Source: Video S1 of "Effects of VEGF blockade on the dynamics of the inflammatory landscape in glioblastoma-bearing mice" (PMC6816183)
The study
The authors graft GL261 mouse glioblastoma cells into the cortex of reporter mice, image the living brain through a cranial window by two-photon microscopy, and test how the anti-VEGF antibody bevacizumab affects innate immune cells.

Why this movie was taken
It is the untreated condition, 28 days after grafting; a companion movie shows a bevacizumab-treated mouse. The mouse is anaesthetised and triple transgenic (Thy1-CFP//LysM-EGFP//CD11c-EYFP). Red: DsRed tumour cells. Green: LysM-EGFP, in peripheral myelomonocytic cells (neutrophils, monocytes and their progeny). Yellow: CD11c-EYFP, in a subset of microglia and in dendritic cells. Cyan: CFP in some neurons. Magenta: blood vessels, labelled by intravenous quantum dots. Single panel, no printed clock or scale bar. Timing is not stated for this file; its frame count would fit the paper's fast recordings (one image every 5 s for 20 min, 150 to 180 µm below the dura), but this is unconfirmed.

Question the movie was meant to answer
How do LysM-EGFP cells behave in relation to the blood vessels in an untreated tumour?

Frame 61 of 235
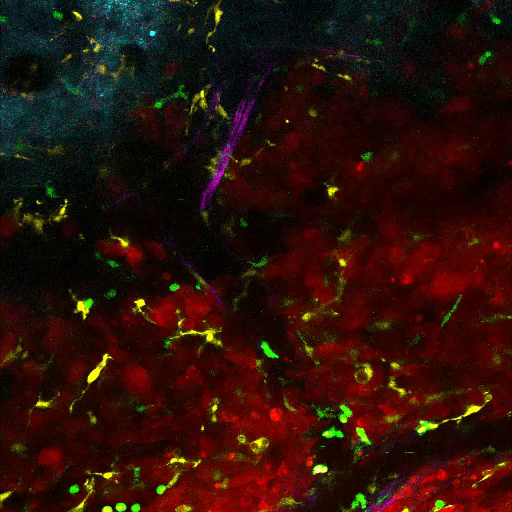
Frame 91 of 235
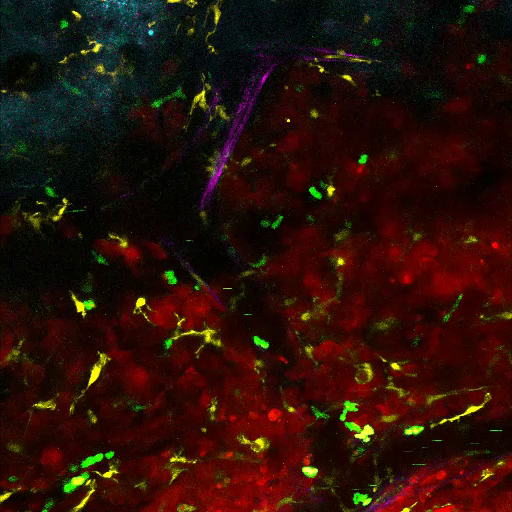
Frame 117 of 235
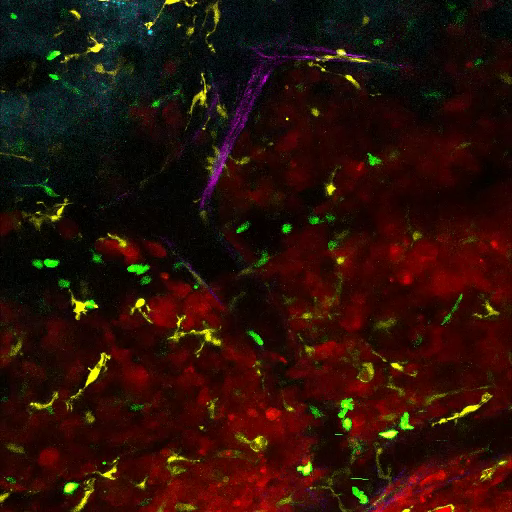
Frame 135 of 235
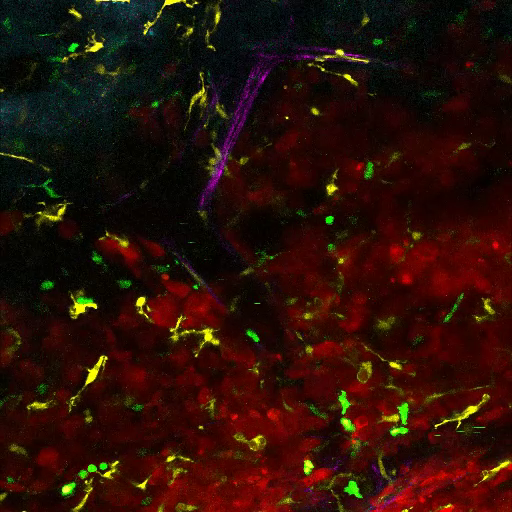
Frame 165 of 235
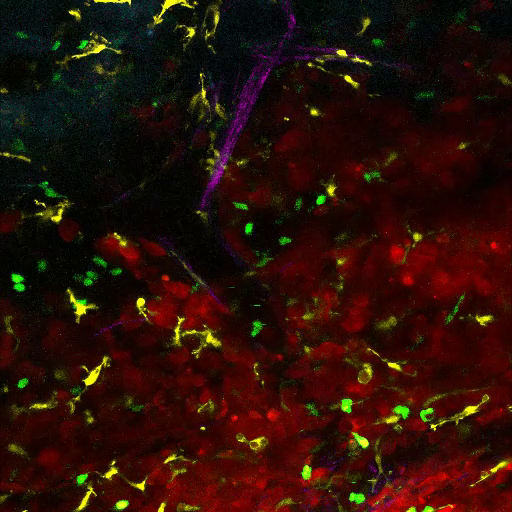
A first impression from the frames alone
Two LysM-EGFP cells arrest in turn at the same point and others gather behind them. Seen: one cell holds from about frame 53 to 92 while others arrive, pass or pack into an oblique train. It leaves, the vessel empties, and from about frame 115 another cell stops almost exactly there until about frame 145. Established: leukocyte plugging contributes to stalled flow in brain capillaries (PMC8962364). Inference: a fixed narrowing, branch point or adhesive endothelial patch could make this vessel an intermittent valve. If common, it could contribute to uneven perfusion in the untreated tumour.

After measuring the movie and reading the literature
Two immune cells pause at one vessel spot
In one small tumour vessel, two white blood cells paused one after the other within half a cell width of each other while other cells still got past, which looks more like cells clinging to a vessel wall than a plug, although the wall and the blood flow could not be seen.

First, what could not be tested: the vessel wall is not visible at this site, plasma and red-cell flow were not measured, and no adhesion molecule was stained or blocked. Cause is therefore inferred.

What is seen: in one small vessel of one untreated tumour, two LysM-EGFP cells stop in turn at nearly one place, the first from frame 53 to 95 and the second from 115 until it creeps away at 143-145. Their mean positions differ by 5 px, about half a cell. They differ in size and colour balance, so this is not one returning cell. One file frame in five is a duplicate, so the holds last 34 and 24 true images. At the paper's fast rate that would be about 3 and 2 minutes, but this file's timing is unconfirmed.

The 'gathering behind' part fails as a general statement. One brief train overlies the first cell at 88-92; other trains pass at 97-98 and 105-113 with the site free, so trains need no blocker. Cells appear downstream during both holds. Excluding the second cell's own exit, the onset count is 5 in 57 images against 13 in 126, ratio 0.85, but the interval is 0.24-2.54. Complete block of labelled traffic is excluded if passing cells share the lumen; a several-fold reduction is not. The lane swept by moving cells is about two cells wide with no pinch at the site, though this is a projection.

Both cells slow over several images and then creep downstream, as leukocytes do when rolling and adhering. The bevacizumab movie shows this against a visible wall: a cell clings to an outer bend, creeps along, and another takes about its starting place while others pass. That is one treated vessel.

Whether the spot is special is open. A brief third hold occurs there, but a fourth lies upstream. Two long holds this close on a 125 px path would coincide by chance roughly one time in ten, and the site was picked because it was striking.

Figure S2A presents this field as a maximum projection, so rows of dots could partly be one cell at several depths; my spacing test did not settle it.

The paper counts travelling cells and stresses rapid flow; none of the six figures I viewed marks these holds. Adherent and rolling leukocytes in tumour venules are described (PMC6071013), and in brain venules after stroke. What remains new is a two-cell coincidence. The valve and uneven-perfusion inference is unsupported.

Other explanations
1. Plug or intermittent valve, complete block of the lane: about 3%. Against: cells downstream in both holds. Partial impedance: about 15%; not excluded by the counts, flow unmeasured, no pinch seen.
2. Fixed adhesive patch, bend or branch catching successive cells (a refinement of the best explanation): about 30%. For: 5 px coincidence of 2 of 2 long holds; brief third hold there; S2 bend case. Against: fourth hold lies upstream; two long holds within 5 px of a 125 px path coincide by chance about 1 in 10 (rough estimate, site chosen afterwards); no marker.
3. Held cells outside the lumen or in a vessel at another depth: about 10%. For: Figure S2A shows this field as a maximum projection. Against: both arrive with the stream and cell 2 leaves along it.
4. 'Trains' are one moving cell drawn at successive depths. Unresolved: spacing test not significant in any of 5 regions (small vessel gap variation 0.183 v 0.205, p = 0.22), without positive control. Affects the packing claim, not the holds.
5. Looped or frozen footage: rejected; repeats are single frames and traffic changes around the holds.

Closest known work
Nearest opened: PMC6071013 (passages read): intravital imaging in mouse tumours (subcutaneous colon carcinoma, intramuscular rhabdomyosarcoma); neutrophils roll or adhere in tumour venules, adherent ones staying put, adherence counted from 30 s. Same: leukocytes holding in tumour vessels. Differs: not brain; no repeated use of one spot in the passages read.
PMC8818753 (passages read): rolling and firm adhesion in pial venules after stroke, dependent on ICAM-1/CD18; deep cortex mostly capillary plugging. Differs: no tumour.
PMC8962364 (passages read): pericyte loss raises VCAM-1/ICAM-1 and capillary stalling. Differs: flow interrupted in capillaries.
PMC4872227 (passages read): same group and model; LysM-EGFP cells in and around tumour vessels; no arrest described in the passages read.
PMC8485030, PMC5742122 (abstracts only): crawling monocytes.
Left as new: only the near-coincidence of 2 successive long holds in one glioblastoma vessel, not shown to exceed chance.

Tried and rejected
- Passage drop during holds: none detected, but underpowered (rate ratio 0.85, 0.24-2.54). Upstream entries followed by downstream signal within 3 images: 4/7 in holds v 4/8 otherwise, uninformative. The detector also missed visible downstream cells (frame 90 at two thresholds).
- Circular shift of hold windows: observed 6, null mean 6.2.
- Pinch at site: none in swept-lane width; projection-based.
- Depth-slice replicas: spacing and brightness tests null; first version contaminated by static yellow cells.
- Automatic hold detection in S1 and S2: swamped by static cells and dense traffic. S2's longest automatic 'hold' (41,188) is several cells, so counts are not used.
- Drift and duplicates do not create the holds.

